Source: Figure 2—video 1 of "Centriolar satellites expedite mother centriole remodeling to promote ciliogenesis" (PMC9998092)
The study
The authors made mice lacking PCM1, a protein needed to form centriolar satellites (small membrane-less granules around the centrosome and the base of cilia), and examined tissues and cells that carry cilia or flagella, sperm among them.

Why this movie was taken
It is the wild-type reference for sperm shape and movement; companion movies show sperm from Pcm1 mutant mice. Live wild-type mouse sperm, each with a head and a tail (flagellum), are in dilute methyl cellulose. The caption says they were isolated from testes, whereas the methods describe dissecting the cauda and caput epididymides into M2 medium and imaging in M2 or 1% methyl cellulose in sealed capillary tubes. It is a single greyscale panel, apparently transmitted light, with no fluorescent marker mentioned. The printed clock runs from 0 to 990 ms; the file has 199 frames, about 100 of them distinct. No scale bar is visible in the frames supplied, and the objective used is not stated for this movie.

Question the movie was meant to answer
What do the heads and tails of wild-type sperm look like, and how, if at all, do the sperm move?

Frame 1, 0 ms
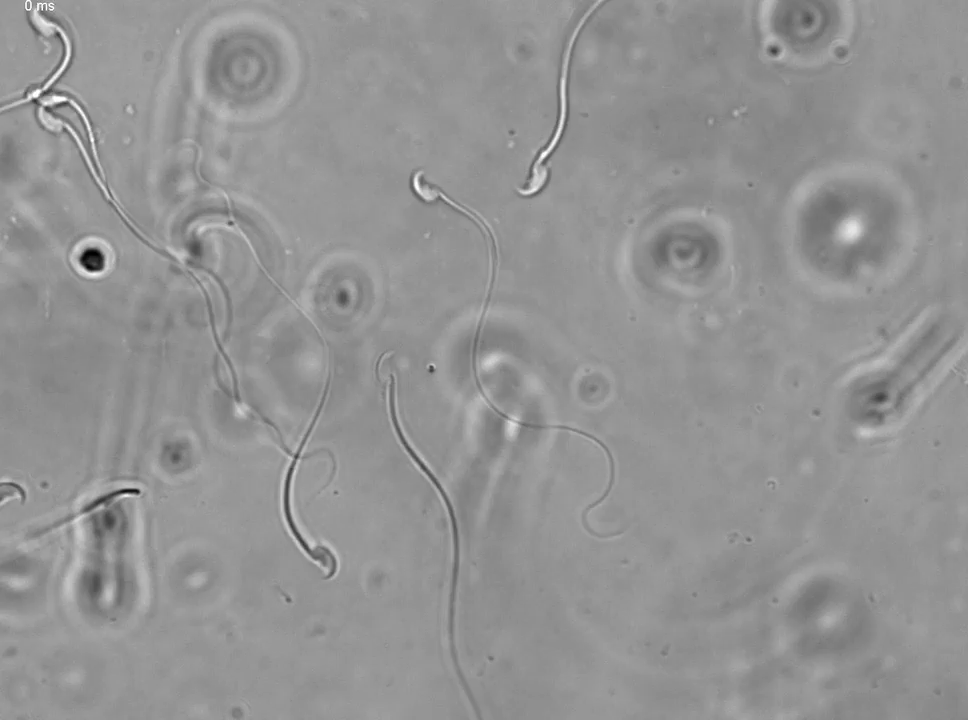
These are mature-looking mouse sperm, cells stripped down to a DNA package and a motor. Each in-focus, flat-lying head has the hooked, sickle shape typical of mouse, with tightly condensed chromatin and, known from other work, an acrosome over its convex edge. The flagellum leaves the base of the head, thick at first and tapering to a fine tip. That taper fits a mitochondria-wrapped midpiece, then a principal piece stiffened by outer dense fibres and fibrous sheath, then a thin end piece, although transmitted light does not resolve these structures. Inside runs a 9+2 axoneme, whose dyneins use ATP to slide neighbouring doublets; anchoring at the base and links between doublets turn sliding into bends that normally travel tailward and push the cell forward.

The axoneme grows from a centriole in the spermatid, so losing PCM1 and its satellites could affect tail assembly, head shaping or beating. This wild-type sample sets the standard for all three.

At 0 ms several flagella hold smooth curves, one of them a multi-bend S along its full length, while a few sperm have crossed or entangled tails. Bends fit active beating, but a resting tail can also be curved, so one frame cannot establish motility; later frames must show whether the curves change or travel.

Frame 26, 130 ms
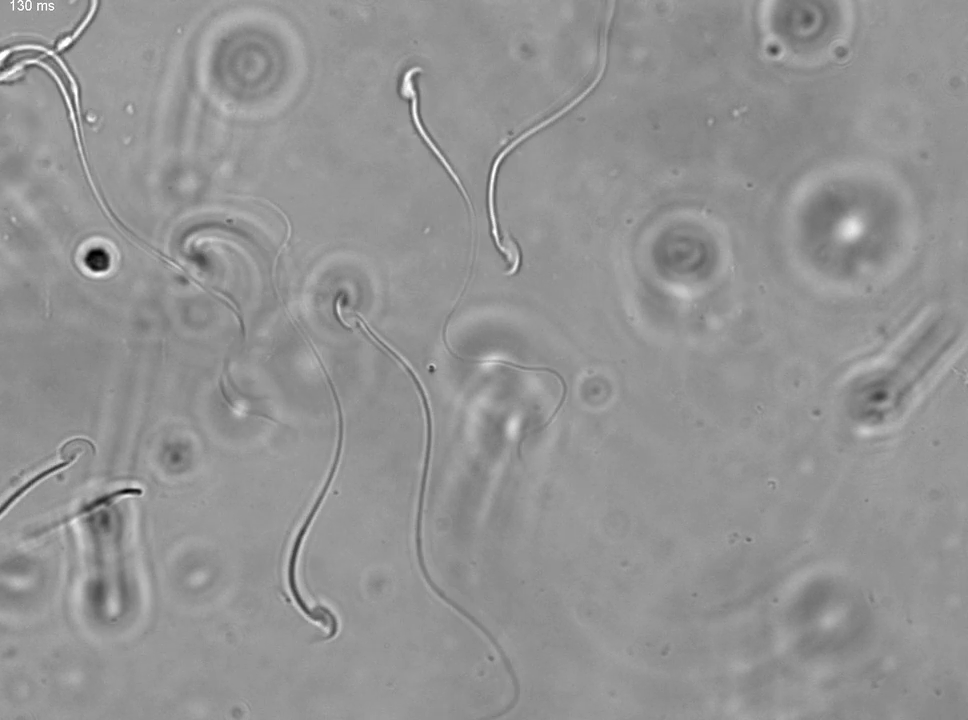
Live sperm are now clearly swimming: active bending of their flagella drives them head-first. Within 130 ms the two upper sperm, the central one below them and the lower head-down cell each advance along their own axis in different directions, which rules out shared drift. The upper S-shaped sperm covers roughly a fifth of its length, and its tail tip follows. Near the head, its flagellum alternates between bent and nearly straight more than once, so a beat takes only tens of milliseconds. The head swings from side to side, probably because it counterbalances the tail's sideways forces. At this scale viscosity cancels coasting, so progress requires continual dynein work and a wave that is not time-reversible.

The neighbouring pair moves together with its flagella closely aligned; contact or fluid coupling could explain this. The head-down cell's tail crossed the pair's tails at 0 ms but has since separated, so that crossing was not an entanglement. A few defocused sperm-like objects barely move, perhaps dead or stuck.

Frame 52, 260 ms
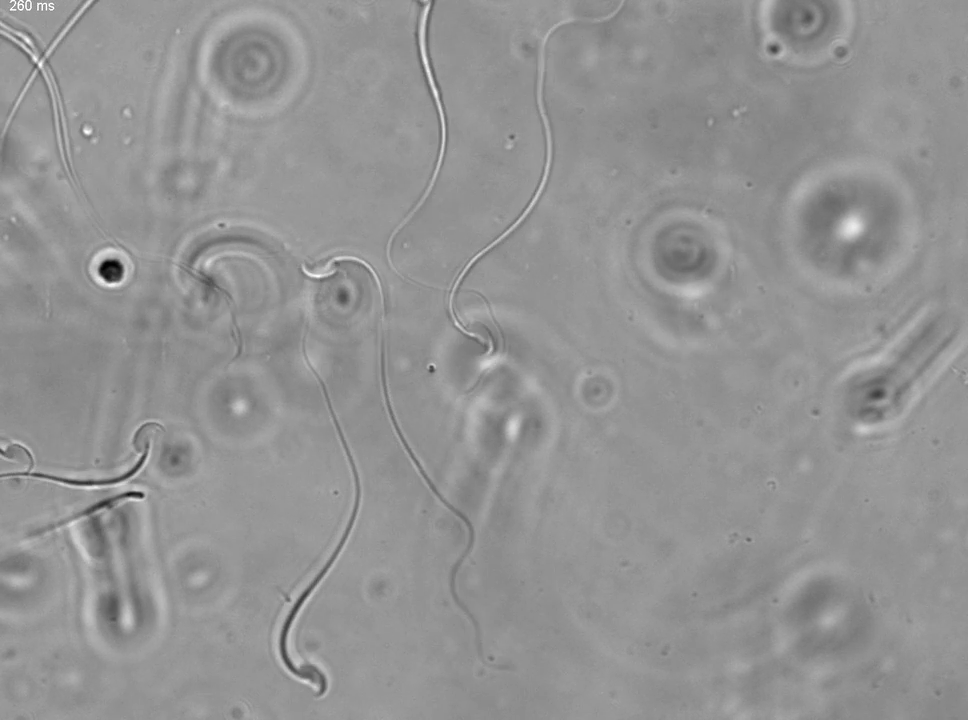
The sperm's axonemes keep a regular rhythm that now reads clearly as a travelling wave. In the upward-swimming sperm, a bend appears just behind the head at about 210 ms and lies farther down the flagellum by 260 ms, while the cell moves the other way. This pattern fits dynein activity switching between opposite sides of the axoneme, with each bend passed tailward. The lower head-down cell's neck curves at about 130, 190 and 260 ms and straightens between, and the cell entering nearby swings its head through a cycle in about 80-90 ms, so beats run near 12-15 per second. The thick proximal tail makes broad arcs, whereas the thin distal tail bends more tightly, probably because its dense fibres taper.

The descending upper cell advances about 80 pixels; assuming a total length near 120 µm, known for mouse sperm, that is roughly 150 µm/s. It crosses its neighbour's tail without obvious stalling. The neighbouring pair's heads have left the field, so their cooperation can't be judged further.

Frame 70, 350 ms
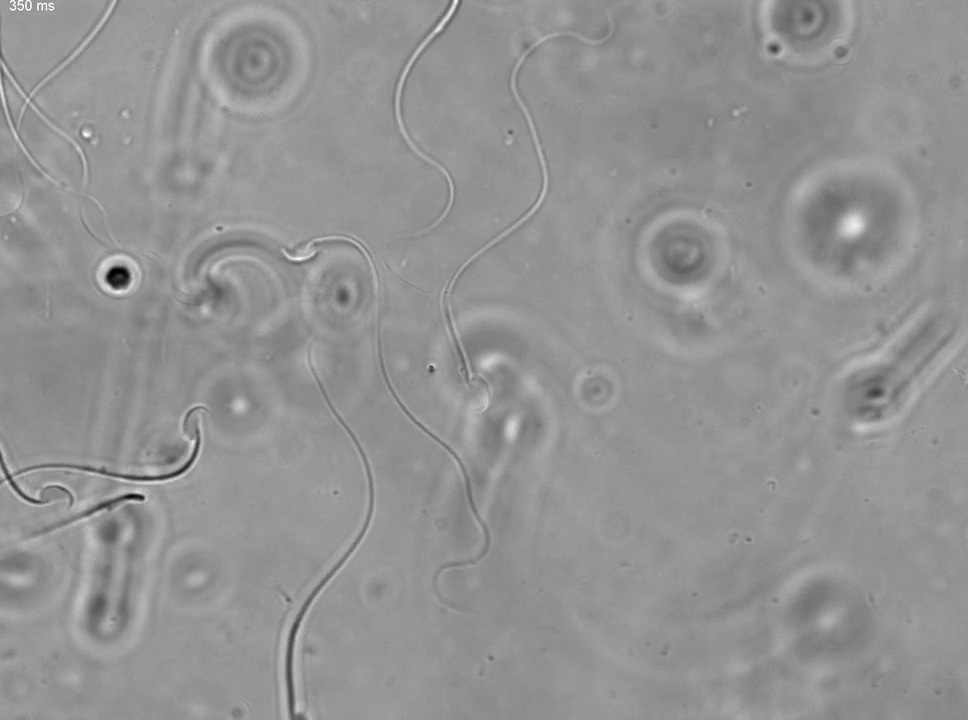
The sperm complete about one more beat cycle, and progress accumulates through successive bends. The cell entering from the left starts with its neck sharply curved, straightens and slightly reverses the bend by about 320 ms, then curves again by 350 ms, its head ending roughly 11 µm ahead on the earlier length assumption. The strokes are lopsided near the head: this cell, the upward swimmer and the lower head-down cell each curl the neck strongly away from the hook, by roughly 60-100°, and otherwise do little more than straighten it. Dyneins on one side of the axoneme probably pull harder or longer there, although the tail's angled insertion on the head could contribute. The hook stays on the same side, so no obvious rolling averages the bias out; in other mouse sperm, non-rolling cells with lopsided beats swim in circles (PMC4354980).

The upward-swimming sperm swings its head through a similar cycle but gains only about 6 µm, so progress per beat varies between cells. A second entering sperm crosses its neighbour's tail and keeps moving.

A fine filament sweeps beside the defocused arched sperm, but it runs on from the tails of the departed pair and is drawn after them by about 350 ms. The arched sperm shows no beat of its own and only drifts slowly, so it may be dead.

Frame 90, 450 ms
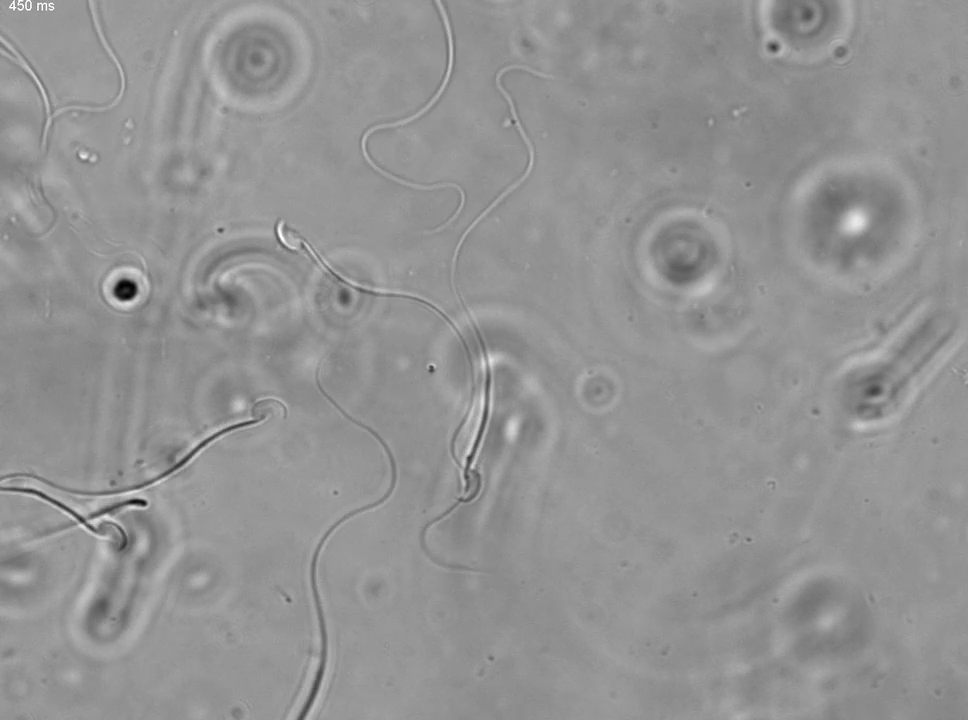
The entering sperm's axonemes complete another beat, and one bend can now be followed backward. In the leading cell, the neck's strong curve relaxes and an opposite bend appears behind the head by 380 ms. By 430 ms that bend lies about 25 µm farther back on the earlier length assumption, while a new neck bend repeats the first. The wave therefore runs rearward near 500 µm/s in the dish, against roughly 150 µm/s of forward progress. This slip is expected at low Reynolds number, where thrust comes from a thin filament's greater resistance to sideways than lengthwise motion.

The descending sperm keeps its pace of about 12 µm per 70 ms beat, even as its head and neck meet the upward swimmer's distal tail from about 390 ms. Between about 380 and 440 ms its head and neck go from pale and blurred to dark and sharp, so it is probably changing depth as it swims, and contact between the two remains uncertain.

The upward swimmer's stride has fallen: from one neck curl to the next, about 75 ms apart, its head gains only 2-3 µm, against about 6 µm per beat just before. Its neck still curls fully, so the head swings more than it advances. The fall began before the two tails met.

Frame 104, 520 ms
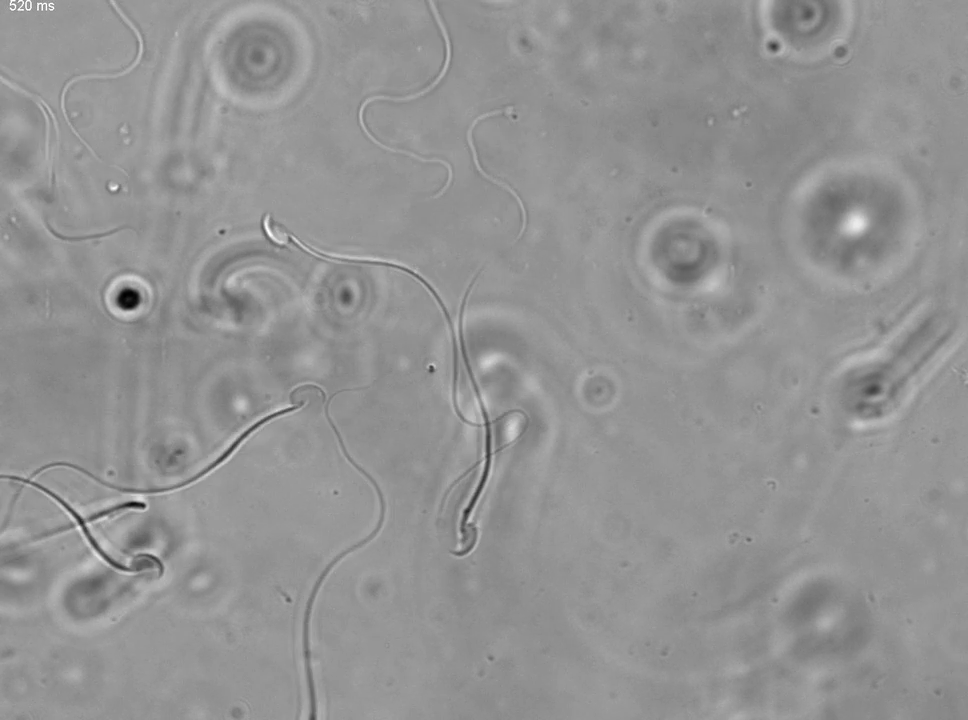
The leading entering sperm completes almost exactly one beat, so its axoneme is cycling about every 70 ms, near 14 per second. Its neck straightens by 470 ms, curls sharply by 490 ms, then releases that bend tailward; by 520 ms the flagellum nearly repeats its 450 ms shape with the head about 40 pixels ahead, roughly 10 µm on the earlier length assumption. The neck curl builds over some 20 ms and opens about as fast, fitting dynein activity switching sides as the previous bend moves away.

The descending sperm gains about 55 pixels, whereas the upward swimmer gains only about 15 despite a strong neck bend. The upward swimmer's distal tail folds into a tight loop across the descender's proximal tail; fluid coupling or contact may contribute, but both keep beating. Part of the descender's distal tail fades from focus at 520 ms, supporting a three-dimensional beat.

The leading sperm's hook now lies beside the lower cell's tail tip, without clear evidence of attachment.

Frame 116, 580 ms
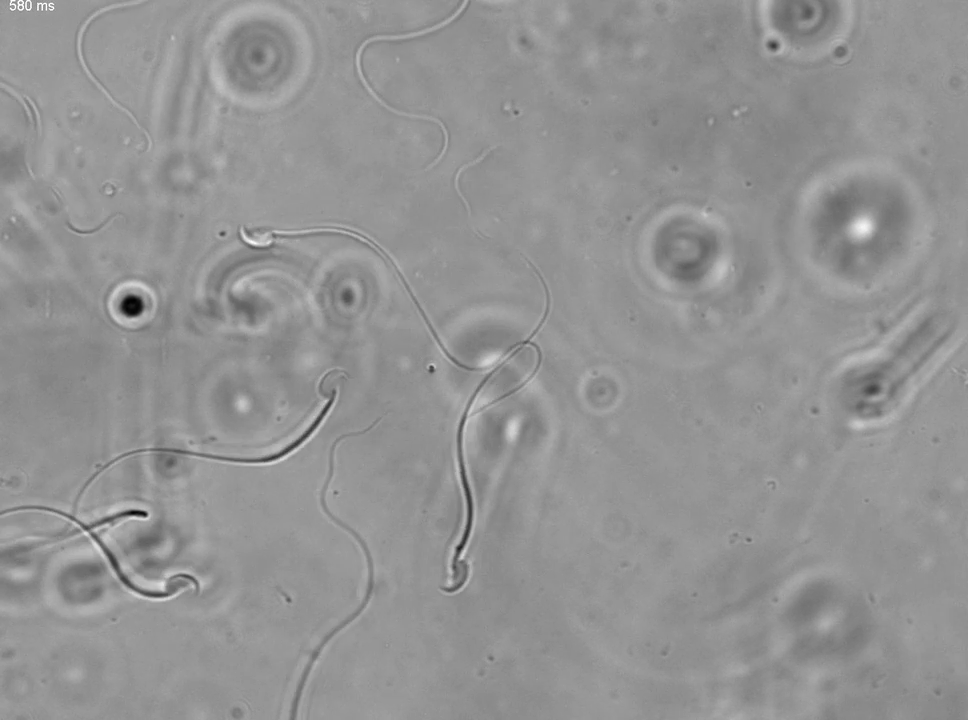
The sperm's axonemes keep beating independently, each to its own rhythm. The leading entering sperm curls its neck sharply again at about 560-570 ms, 70-80 ms after the last curl, supporting the 14-per-second estimate. An opposite bend, just behind its neck at 540 ms, has moved some 80-90 pixels tailward by 580 ms, while the head gains about 35. The lower entering sperm curls its neck at 520 ms, reverses it by about 550-560 ms and curls it again by 580 ms, out of phase with its neighbour. This fits dynein switching timed within each axoneme rather than by a shared signal.

The leading sperm's hook and the lower cell's tail tip are now apart, so nothing held them together. The upward and descending sperm's tails lie almost side by side around 550-570 ms, then a loop opens again nearer the descender's tail tip as the cells move apart. The crossing tails therefore slide past each other without locking, though brief contact or fluid coupling remains possible.

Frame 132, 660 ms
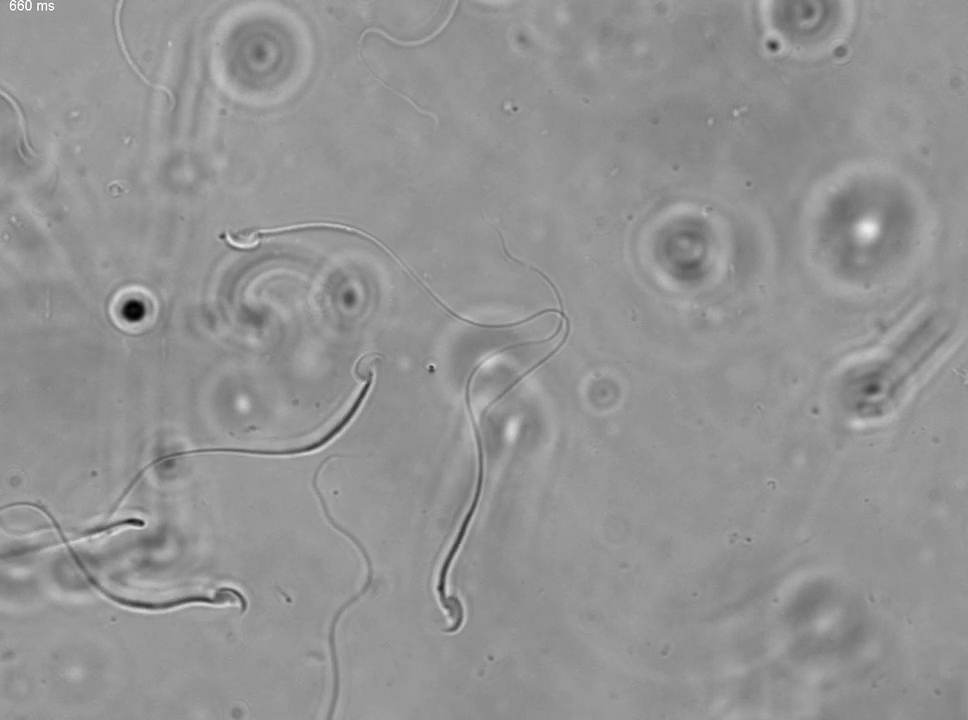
Each sperm's axoneme keeps its own tempo, and the two entering cells now differ measurably. The leading cell straightens its neck by 600 ms, reverses the bend slightly around 620 ms, curls it again at 640 ms and nearly regains its 580 ms shape at 660 ms, a beat of 75-80 ms. Its lower neighbour is already back to its 580 ms shape by 640 ms, about 60 ms per beat, and gains roughly 50 pixels against 35-40. Differences in dynein activity, ATP supply or local drag could set these rates.

Both hooks stay on the same side, so these cells still beat without obvious rolling.

The upward swimmer, now pointing sideways, gains only about 15 pixels despite a strong neck bend at 640 ms, whereas the descender gains nearly 40. Their distal tails remain crossed and turn sharply at a shared point by 660 ms. That weakens my earlier "without locking": transient hooking is possible, although the descender's continuing progress argues against a firm tether.

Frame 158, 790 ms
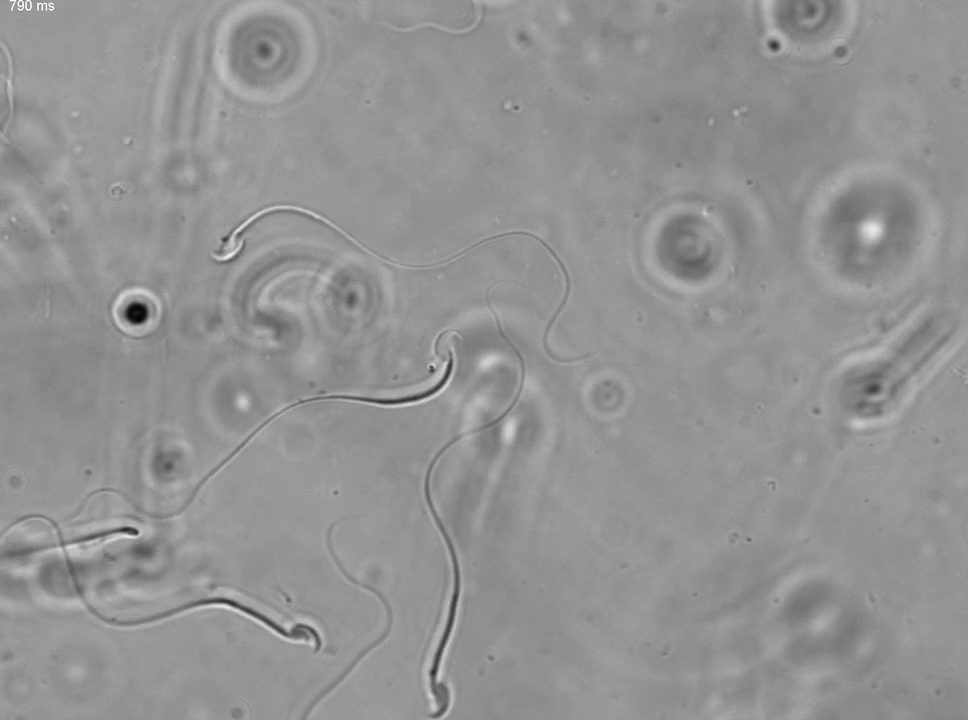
The two tangled sperm come apart, showing that their tails were at most transiently hooked. The upward swimmer's distal flagellum stays against or across the descender's until about 770 ms, when only the descender's fine tip still overlaps it, and the tails no longer cross at 790 ms. Continued bending and the descender's forward pull, about 19 µm over this interval on the earlier length assumption, probably drew them apart.

The upward swimmer's axoneme still works: its shape nearly repeats between 660 and 740 ms, and bends fill its whole tail. Yet its head gains only about 2-3 µm in that beat, against roughly 10 µm per beat for the leading entering sperm. Poor progress with a similar rhythm suggests a mechanical limit or a less effective waveform rather than failed dynein. The crossing probably did not start it, because the stride had already shortened before the tails met near 390 ms, and the particle now beside its head was reached later still. Loose adhesion to a surface remains possible.

The leading sperm repeats its neck curl from 720 to 790 ms, while its lower neighbour cycles in about 50-60 ms, so their separate tempos persist.

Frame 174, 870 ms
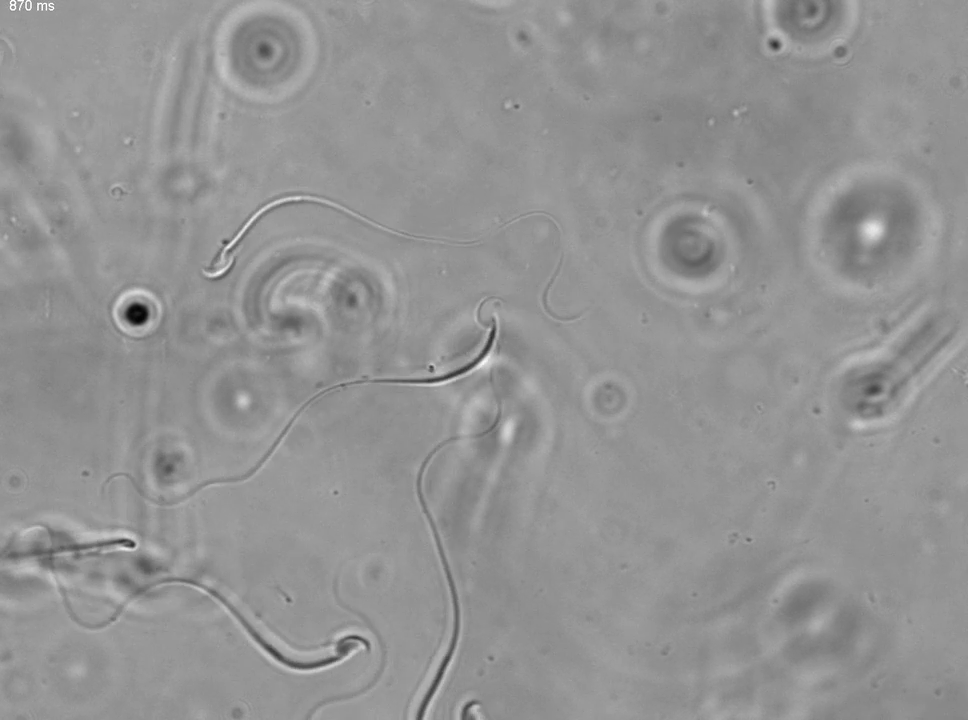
Free of the crossing, the upward swimmer, now turned head-down, still beats strongly but barely advances, so the tail crossing does not explain its poor progress. From 790 to 870 ms its axoneme completes about one cycle: the neck straightens by about 810 ms, curls sharply at 850 ms and nearly regains its shape, yet the head gains only about 5 µm on the earlier length assumption. Loose head adhesion or surface drag remains possible. Part of its distal tail fades around 840-850 ms, so some of its beat probably lies out of plane.

The leading entering sperm has a similar cycle, about 75-80 ms, but gains about 12 µm; similar timing with unequal thrust points to mechanics or waveform rather than beat rate. Its lower neighbour repeats in about 60 ms.

These two heads cross the distal tails of other sperm without obvious stalling, though contact is unproven. The descender's head leaves the field by 850 ms; the head visible beside its tail at 870 ms may be its own, swung back by a neck bend, or another cell's.

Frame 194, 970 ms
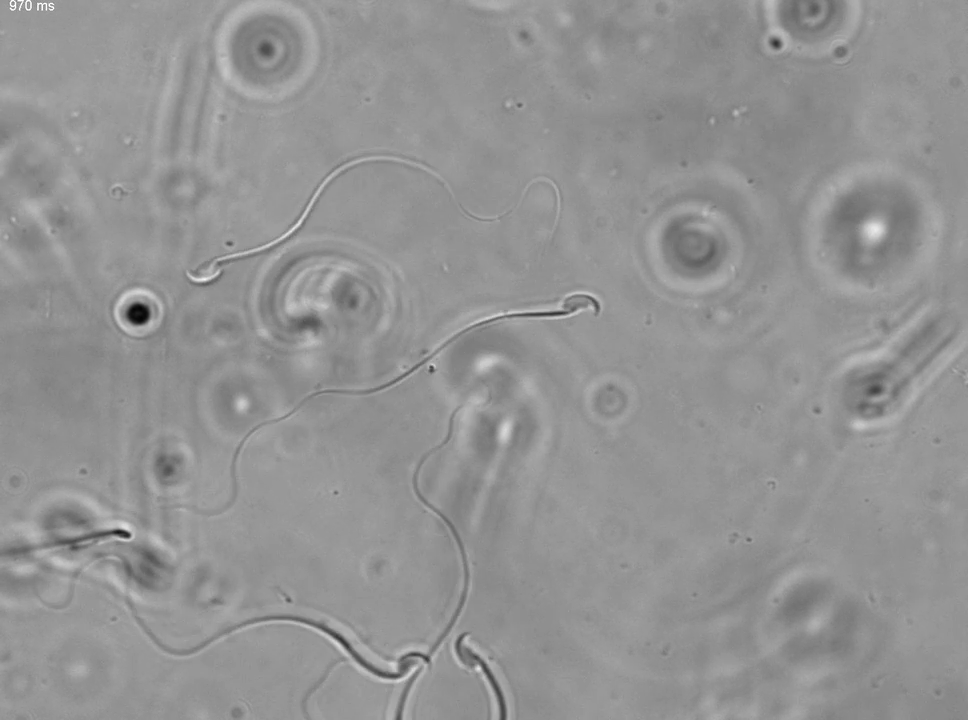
Each sperm keeps its own beat, and forward progress still doesn't follow beat rate. The leading sperm repeats its 900 ms shape at 970 ms, a beat of about 70 ms that advances its head roughly 11 µm on the earlier assumption. Its lower neighbour repeats every 55-60 ms, about 17-18 beats per second, but gains only 8-9 µm per beat, so the two cover ground at nearly the same pace. Faster dynein switching therefore does not guarantee faster swimming; waveform and drag probably set the yield.

The poorly progressing sperm curls its neck at 920-930 ms and sends the bend tailward, yet gains only about 4 µm in a similar 70 ms cycle. With its tail clear for nearly 200 ms, lasting drag, weak head adhesion or an ineffective waveform is likelier than residual tangling.

The head beside the descender's tail now shows its own neck. Joining it to that tail would make a cell somewhat longer than a normal sperm, so it probably belongs to another cell, swimming inward.

